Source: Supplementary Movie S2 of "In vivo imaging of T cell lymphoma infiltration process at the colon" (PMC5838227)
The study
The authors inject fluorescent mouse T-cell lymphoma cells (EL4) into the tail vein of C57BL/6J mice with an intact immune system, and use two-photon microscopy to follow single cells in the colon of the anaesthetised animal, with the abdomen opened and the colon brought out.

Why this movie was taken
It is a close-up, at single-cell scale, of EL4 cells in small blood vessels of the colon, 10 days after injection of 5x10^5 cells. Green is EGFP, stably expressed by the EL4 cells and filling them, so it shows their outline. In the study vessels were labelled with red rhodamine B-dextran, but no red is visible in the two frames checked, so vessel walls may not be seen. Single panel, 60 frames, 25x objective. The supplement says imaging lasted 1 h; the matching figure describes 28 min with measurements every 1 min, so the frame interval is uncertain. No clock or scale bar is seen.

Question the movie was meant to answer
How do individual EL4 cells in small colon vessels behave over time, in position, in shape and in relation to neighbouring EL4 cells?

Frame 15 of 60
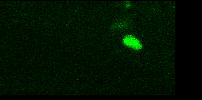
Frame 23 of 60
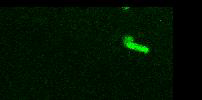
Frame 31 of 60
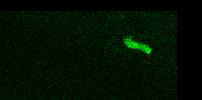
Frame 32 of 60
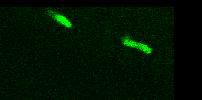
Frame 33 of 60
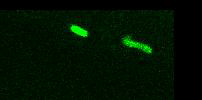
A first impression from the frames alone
The lodged EL4 cell opens into two arms joined at a bend, keeps one and withdraws the other to become a rod. Seen: an oval body (15) splits into two strands (16-19), forms a hairpin (21), then one arm shrinks gradually to a nub while the other lengthens. Known: dendritic cells at channel forks retract the losing protrusion by actomyosin contraction. Inference: this may be path choice by a lymphoma cell held in a capillary, with reshaping largely separate from net travel. No vessel fork is visible.

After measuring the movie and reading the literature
Lymphoma cell at vessel junction loses one arm
One lymphoma cell, stuck where small colon vessels appear to meet, briefly showed two side-by-side arms, then one arm faded from view while the other lengthened and the cell became a rod.

This report rests on one cell. No 3D stack, no vessel image in the same frames and no flow or myosin test exists, so the cause is untested. The one test of the idea that could be run, whether the lost arm's signal reappears in the kept arm, came out only partly in favour.

A lymphoma cell that blocks a small vessel is easily thought of as a plug. The first reader saw this one open into two arms, lose one and become a rod. The ending is really there. From frame 18 to 32 the lower arm grows from 19.5 to about 31 pixels. The far part of the upper arm disappears between frames 20 and 23, and the nub fades by about 32. The beginning needs correcting: the cell is two-lobed from the start, and its lower arm first shortens. The apparent splitting at 16 and 18 is partly motion blur, and the cleft is secure only at 19-21.

Is it volume moving from one arm to the other? Area holds within about 6%. Signal does not: only about 60% of what the upper arm lost by frames 27-34 appears in the lower arm, and the whole cell's signal rises at 20-22 and then falls 22%. Part of the arm may have slid out of focus.

The first reader lacked a fork. Fig. 4A supplies one: vessels meet where the cells sit, with exits to the upper and lower right. The bend faces the side the second cell comes from, and that cell's pseudopod later reaches the base of the lost arm. A cell at a junction giving up one direction is the likeliest reading, at about even odds. A fold in a wide junction is still possible, as is passive draping. A neighbour changes position as the arm goes, a single coincidence.

It does not repeat. In Movie S1, 0 of 12 long tracks go from compact to rod; one cell keeps an unresolved bent shape and one becomes more compact.

The paper's figure begins once the cell is a rod, and the text read does not discuss the earlier frames. It names junction and elongated cells as separate classes. Dendritic cells and neutrophil-like cells retracting a losing arm at a fork are well described in devices, and neutrophils choose branches in living capillaries. What is left is one unreplicated example in a lodged lymphoma cell, hinting that the two classes can be states of one cell.

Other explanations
Arm slides or tilts out of the focal plane (0.2 as main cause; probably contributes). For: total signal falls 22% from frames 20-22 to 27-35 and 9% below frames 2-14, faint stub persists; stack or single plane not stated in the Methods passages read. Against: the lower arm lengthens about 10 px meanwhile and area holds.
Fold in a wide junction pocket, no second branch entered (0.2). For: parallel arms, plump body like the paper's 'T-junction' class. Against: clear cleft at 19-21, second route in Fig. 4A.
Two overlapping cells (0.07). For: two lanes; total signal rises at 20-22 and then falls. Against: continuous bend; the upper arm carries about 30% of the signal but the net fall from before is 9%; area near that of the other single cell (165-200 px).
Registration or motion artefact (0.03 for the whole change); affects frames 1, 16, 18, 36.
Within the main claim, passive draping over a flow divider, as in red-cell lingering, is about as likely as active retraction. For: bend faces the side cells arrive from. Against: lasts many frames, lower arm first shortens.

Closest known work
Nearest, opened: PMC7265309 (passages): dendritic cells at Y-channels put protrusions in both arms and retract the 'loser'; microtubule, Lfc and myosin control tested. Same: two arms, one kept. Differs: in vitro, chemokine-guided, many cells, mechanism known.
PMC10150694 (passages opened): HL60 neutrophil-like cells split their front at channel forks and one front retracts; cites in vivo splitting in neutrophils. Differs: in vitro, migrating cells.
PMC7220926 (passages opened): neutrophils choose branches at capillary forks in living mice. Differs: outcome of choice, not arm loss in a lodged tumour cell.
PMC13197843 (passages opened): tumour clusters crossing capillary-size forks in devices; flow-driven.
PMC8636484 (abstract only): arrest at large-vessel forks. PMC13351919 (abstract only): red cells lingering at forks in vivo.
What is left as new: one unreplicated in vivo example in a lodged lymphoma cell. My searches cover only open papers' titles and abstracts.

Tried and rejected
Tight exchange between arms: rejected (first-difference r = -0.06; signal balance only about 60%). My first reading that signal was conserved: narrowed after a check. Upper-tip length: too noisy. Absolute size: Fig. 4C bar gives about 1.2 um/px, making the rod longer than the paper's mean of 23.8 um, so pixels only. Aligning the second cell at frame 59 with the old upper arm: failed, the rod had moved. S1 as a replicate: 0 of 12.

